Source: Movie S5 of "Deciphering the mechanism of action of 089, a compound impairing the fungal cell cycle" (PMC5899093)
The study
The authors investigate how 089, a small synthetic molecule dissolved in DMSO, acts on fungi, using the budding yeast Saccharomyces cerevisiae and pathogenic fungi, including the mould Aspergillus fumigatus.

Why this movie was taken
It is one of four independent replicates of the DMSO (solvent only, no 089) control, for comparison with movies of cells given 0.4 mM 089. Conidia (spores) of A. fumigatus strain A1160 were grown in Sabouraud medium for 6 h at 37 °C to allow germination, then given DMSO and filmed. Green is GFP-labelled histone H1 (H1-sGFP), which marks nuclei; the grey transmitted-light image shows the cells. Single panel, 512 × 512 pixels, 10 frames, with no printed clock or scale bar. Timing is unsure: the supplement says one image per hour over 6 h, but a figure legend says one every 10 min, starting after 90 min of treatment.

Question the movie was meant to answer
What happens over time to the shape and length of the cells, and to the number and position of their nuclei, when only solvent is added?

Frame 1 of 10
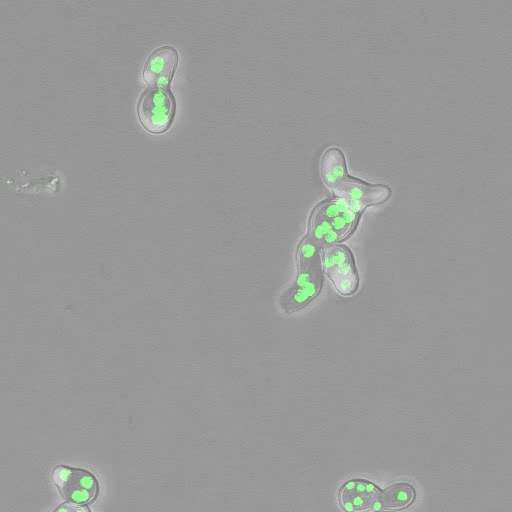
These are germlings of *Aspergillus fumigatus*, caught as they change from rounded spores into filaments. In this and related moulds, a dormant conidium first takes up water and swells evenly. It then sets up a polarity axis, and actin and microtubules direct secretory vesicles carrying membrane and wall-building enzymes to one site, pushing out a germ tube. Nuclei divide without immediate cell division, so they share one cytoplasm, and microtubule motors such as dynein spread them along the tube; septa come later. H1-sGFP binds chromatin, so each compact spot reports a nucleus. The solvent control asks whether tip growth, nuclear division and nuclear spacing proceed normally without 089.

The cells have already established polarity and completed several rounds of mitosis, but not in step. One germling at the lower edge has only a short bulge beside its swollen body, whereas the central group has longer, bent tubes pointing several ways, either from one conidium or from adhering neighbours. Nuclei occupy both bodies and tubes, so some have already moved out. The lower right germling holds about six small nuclei in its body and one in its tube; their small size may reflect recent division. Crowded, merged signal makes counts in the central group minimum estimates.

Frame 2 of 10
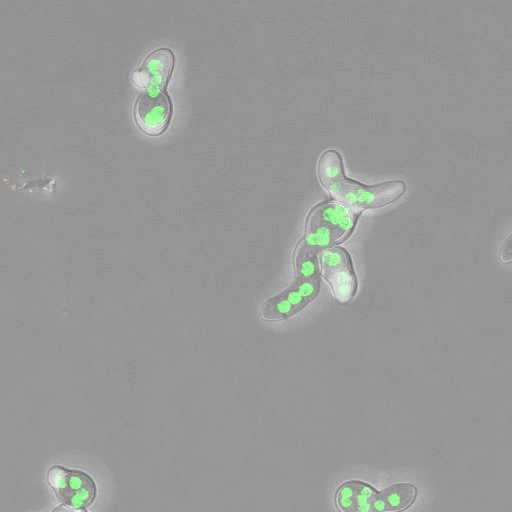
Tip growth and nuclear spreading are running side by side, but unevenly. In the central group, the tube pointing down and the one pointing sideways each lengthen by roughly a third of the swollen body's width, while the short upward one barely changes, so secretion is probably concentrated at the two active tips. That modest extension fits a ten-minute interval better than an hour.

In the downward tube, the clumped nuclei separate into a row and shift toward the tip, leaving nucleus-free cytoplasm at the apex. The count stays near four, so this is mainly repositioning, probably by microtubule motors. Nuclei also advance into the sideways tube, and the upper germling has more at its neck and in its tube.

The lower right germling's small nuclei now look larger, consistent with re-expansion after mitosis, though focus could contribute. A rounded bump beside the upper germling's neck may be a new branch or an attached particle.

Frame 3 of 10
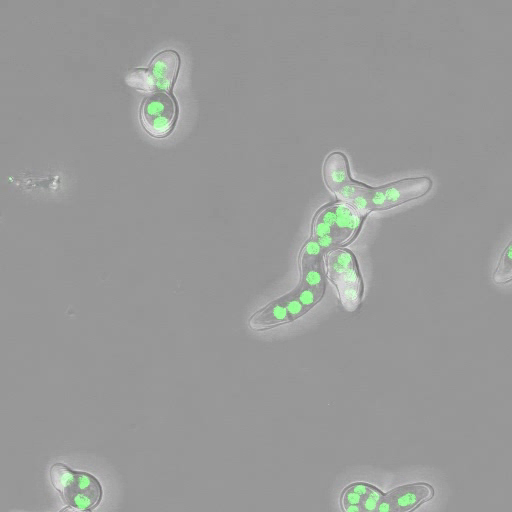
Polarised growth keeps running at the established tips, and it now outpaces the nuclei. The downward and sideways tubes each lengthen by nearly half the central body's width, and the downward tip becomes more tapered. The upward tube again hardly grows, consistent with secretion favouring the other two tips.

Nuclei follow. The four in the downward tube move tipward as separate, round spots, and a fifth sits at its mouth while the clump behind loosens into a chain. The leading nucleus still falls further from the apex, leaving a longer nucleus-free zone, probably packed with vesicles feeding growth. The sideways tube's clump also spreads into a spaced row. This is mostly redistribution: newly resolved spots need not be new nuclei. The longer, double-looking signal in the lower right germling's tube could be a division or two nuclei close together.

The bump on the upper germling has elongated, with H1 signal near its base, so it is probably a new branch rather than an attached particle.

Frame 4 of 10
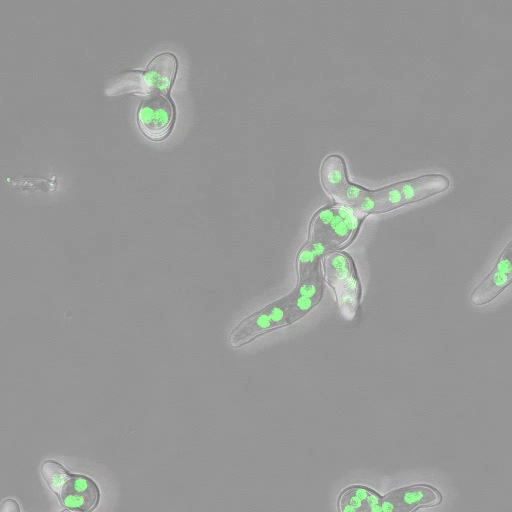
The established tips keep extending, and in the sideways tube the nuclei now keep pace: its two leaders advance about as far as the tip, while those behind move about half as much, so spacing widens. The downward tube grows by about half the central body's width, and its leading nucleus still lags slightly. Its nuclei regroup into three loose pairs as two cross from the body, leaving a nucleus-free gap behind. Other nuclei stay clustered on the body's far side, so transport is probably a balance of opposing microtubule forces rather than bulk flow. The upward tube and its nucleus remain almost still.

The upper germling's outgrowth nearly doubles, confirming a branch; no nucleus is clear within it, but those in its parent tube shift toward its base, so growth again precedes nuclear entry there. At the lower left, the short tube lengthens and the nucleus that already sat at its mouth shifts a little further in. The lower right tube's double-looking signal has not separated, so division remains unproven.

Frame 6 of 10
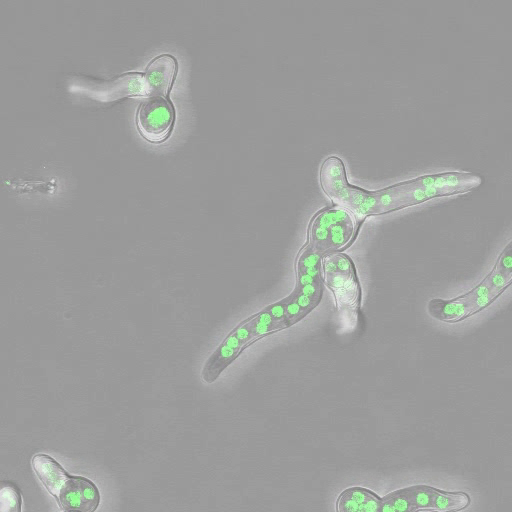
A round of mitosis almost certainly passes through the central germlings straight after frame 4. By frame 5 the downward tube has gone from six nuclei to about twelve, and the connected upward and sideways tubes from five to ten, one clean doubling. Many of the new nuclei lie in close pairs and are about a third smaller than before, while the swollen body still holds several, so its emptying cannot explain the rise. Separating chromosomes were not caught; in *Aspergillus nidulans*, nuclei sharing cytoplasm pass through the cell cycle together [PMC4492595]. A hypha growing in from the side follows one frame later, its large nuclei giving way by frame 6 to smaller, paired ones, and the lower-left tube's single nucleus becomes at least two, a probable division. The upper germling shows no doubling, so germlings are not in step.

The new nuclei already line the downward tube, closing its earlier gap, and its tip extends by nearly a body width over two frames, so division has not stopped growth, as in *A. nidulans* [PMC3691152]. The upper germling's branch nearly doubles and now has a nucleus at its base. The lower right's doubled signal resolves into two separate nuclei, though their origin remains unproven.

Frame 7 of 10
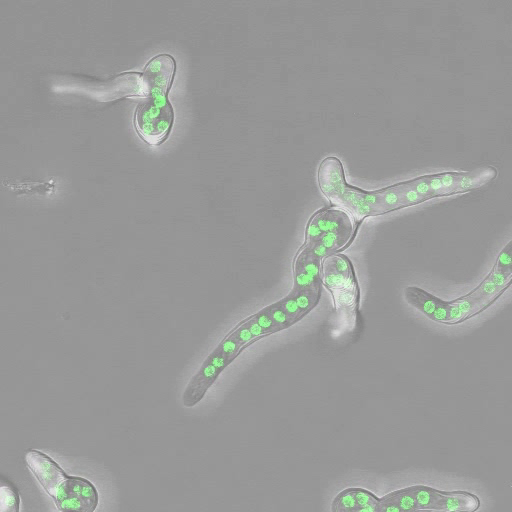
The upper germling has probably now divided its nuclei, later than the central group. The compact H1 mass in its body and two nuclei beyond give way to about eight smaller spots spread through body, neck and upward tube. The old mass may have hidden several nuclei, so an exact doubling cannot be shown. In the lower-left germling, the overlapping body nuclei separate into more, smaller spots, strengthening the case for the division suspected there. The upper branch lengthens by about half a body width, but the nucleus at its base is no longer clear: it either moved back or left focus.

The central germlings are instead spacing out the nuclei made earlier. The downward tube keeps about twelve, but their row loosens, and the leaders advance almost as far as the tip, by more than half a body width. A cluster stays near the neck, reopening a gap. The sideways tube's clump becomes single file, led by one dimmer nucleus where the tube leaves the focal plane, as expected if microtubule motors separate neighbours while tips grow.

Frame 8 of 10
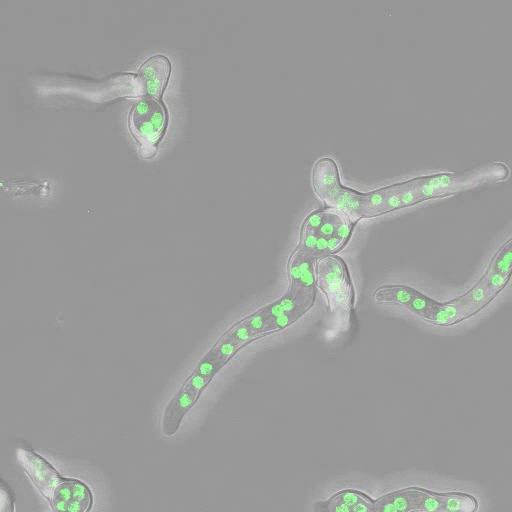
The upper germling appears to be opening a second growth axis: a small bump emerges from its swollen body, opposite the neck, where there was only a tapered end before. In *A. fumigatus*, the second germ tube usually arises well away from the first, at more than 90° in about 95% of germlings [PMC7711769], so this is probably new polarised secretion. A similar projection may be starting on the lower right body. No germling shows a clear new doubling, so this looks like an interval of growth and repositioning.

The downward tube extends by about two-thirds of a body width, and its leading nuclei fully keep pace, while its count stays near twelve. Three nuclei further back bunch together, widening the gap to the neck cluster. In the central body, the clump opens into six round, spaced nuclei. The sideways tube lengthens too, and three of its nuclei bunch. The leader ahead of them is no longer clear; it had already dimmed where the tube leaves the focal plane, so it has probably gone out of focus, and this is not good evidence that nuclei move backward.

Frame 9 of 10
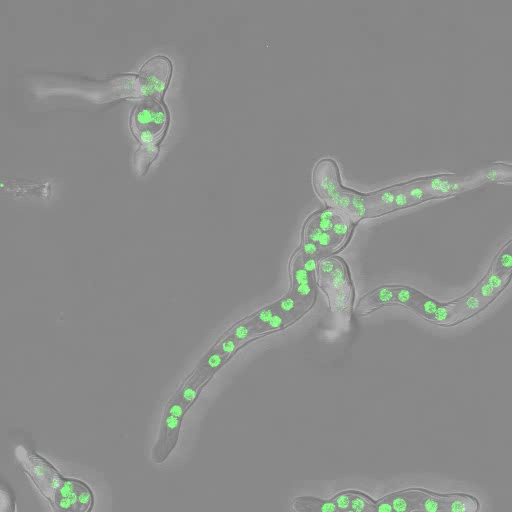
Both suspected new growth axes are now confirmed as second germ tubes. The upper germling's bump grows by about half a body width into a tapered tube most of a body width long, with a nucleus near its base and fainter H1 signal at its mouth. The lower right projection also extends, with a nucleus at its entrance. Again, polarised growth comes first and nuclei follow. In the upper germling's older upward tube, nuclei instead draw back toward the neck, emptying the apex.

The downward tube adds over half a body width while its count stays near twelve, so no new mitosis is evident. Its leaders nearly match the tip, the middle nuclei advance less and those behind least; this stretches the row unevenly, as expected if motors pull nuclei individually. The neck cluster opens into a chain, with a body nucleus at the exit.

The sideways tip has left the field. A faint nucleus now lies well ahead of the bunch, as expected if the leader kept following the tip along the out-of-focus stretch of tube.

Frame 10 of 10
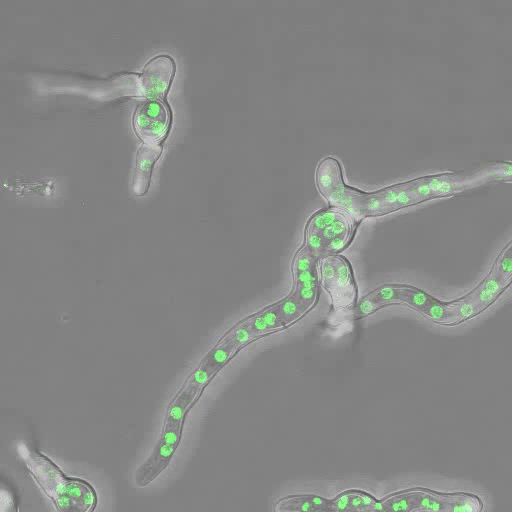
The lower right germling has most likely just passed through a near-synchronous mitosis. Its roughly seven round nuclei give way to about twelve compact spots, each about half the former size, along the body and both tubes. Several lie in close pairs, some still joined by a thin bridge of H1 signal. Arrival from elsewhere would not explain such widespread pairing. The sister nuclei are probably just separating, and their shared cytoplasm would carry the mitotic signal. Its second tube also lengthens, with two of these nuclei inside.

The central downward tube stays at about twelve or thirteen nuclei, so germlings keep separate clocks. Its tip adds over half a body width and the leaders match it, while nuclei nearer the body barely move. A small dark notch on its wall has kept its place since frame 2 without crossing the tube, so it is not evidence of a new septum. In the sideways tube, the faint leader advances again.

A nucleus has entered the upper germling's lengthening second tube. With solvent alone, elongation, division and nuclear spreading therefore continue together to the end.

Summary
*Aspergillus fumigatus* germlings grow by sending secretory vesicles to a few selected tips, while nuclei divide in shared cytoplasm and are moved along the tubes, probably by microtubule motors. If frames are ten minutes apart, as the growth suggests, the movie runs from about 90 to 180 min of DMSO treatment; hourly spacing would make it nine hours, with tips far slower than the roughly 1 µm/min known in *A. nidulans* [PMC5880334].

In frames 1–4 (about 90–120 min), the central germling's downward and sideways tubes lengthened, and clumped nuclei spread into them. Between frames 4 and 5 (about 120–130 min), nuclei in the downward tube rose from six to about twelve and in the connected tubes from five to ten, almost certainly through mitosis. A hypha entering from the side, and probably the lower-left germling, divided by frame 6, the upper germling probably by frame 7, and the lower right one by frame 10 (about 180 min). From frame 8, the upper and lower right germlings also opened second germ tubes, which nuclei then entered. Growth continued throughout, the downward tip speeding up from about 0.4 to 0.7 body widths per frame, and a nucleus-free apex persisted there as its leading nuclei followed the tip.

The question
With solvent alone, cells change from swollen bodies with short tubes into long filaments. The downward tube grows by about five body widths, and new branches and germ tubes appear. Nuclear number rises in steps that differ between germlings, and nuclei spread into rows while some remain in the bodies. Two other solvent replicates (Movies S6 and S7) behave alike.

The movie answers the question clearly for elongation and nuclear spreading (compare frames 1, 3, 6, 8 and 10), but only partly for number. Frames 5 and 10 show convincing increases, with sister nuclei in pairs, yet overlap and focus make many counts minimum estimates, and only frame 10 may catch chromosomes still separating. Rates depend on the uncertain timing. It establishes normal behaviour, but cannot show what 089 does.

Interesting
Some tips stall while others thrive. The central upward tube and the upper germling's first tube hold nuclei yet barely lengthen, so nuclei alone do not sustain growth; active tips may outcompete them for vesicles. The stalling is clear, the cause a guess. Imaging a labelled vesicle protein, then ablating an active tip, would test it.

Nuclei within a germling seem to divide together, but germlings keep separate clocks. This could reflect a shared cytoplasmic signal set by germling age or size. I am confident of the difference between germlings, and fairly confident of synchrony, since pairs appear throughout a germling in one frame. Minute-scale three-dimensional imaging with a mitotic marker would test both.

A hypha entering from the side changes direction, and its tip ends beside the small central germling (frames 6, 8 and 10). This could be attraction, contact guidance or chance; confidence in attraction is low. Tip angles toward neighbours, compared with randomised positions across many fields and with mutants defective in hyphal fusion, would help decide.

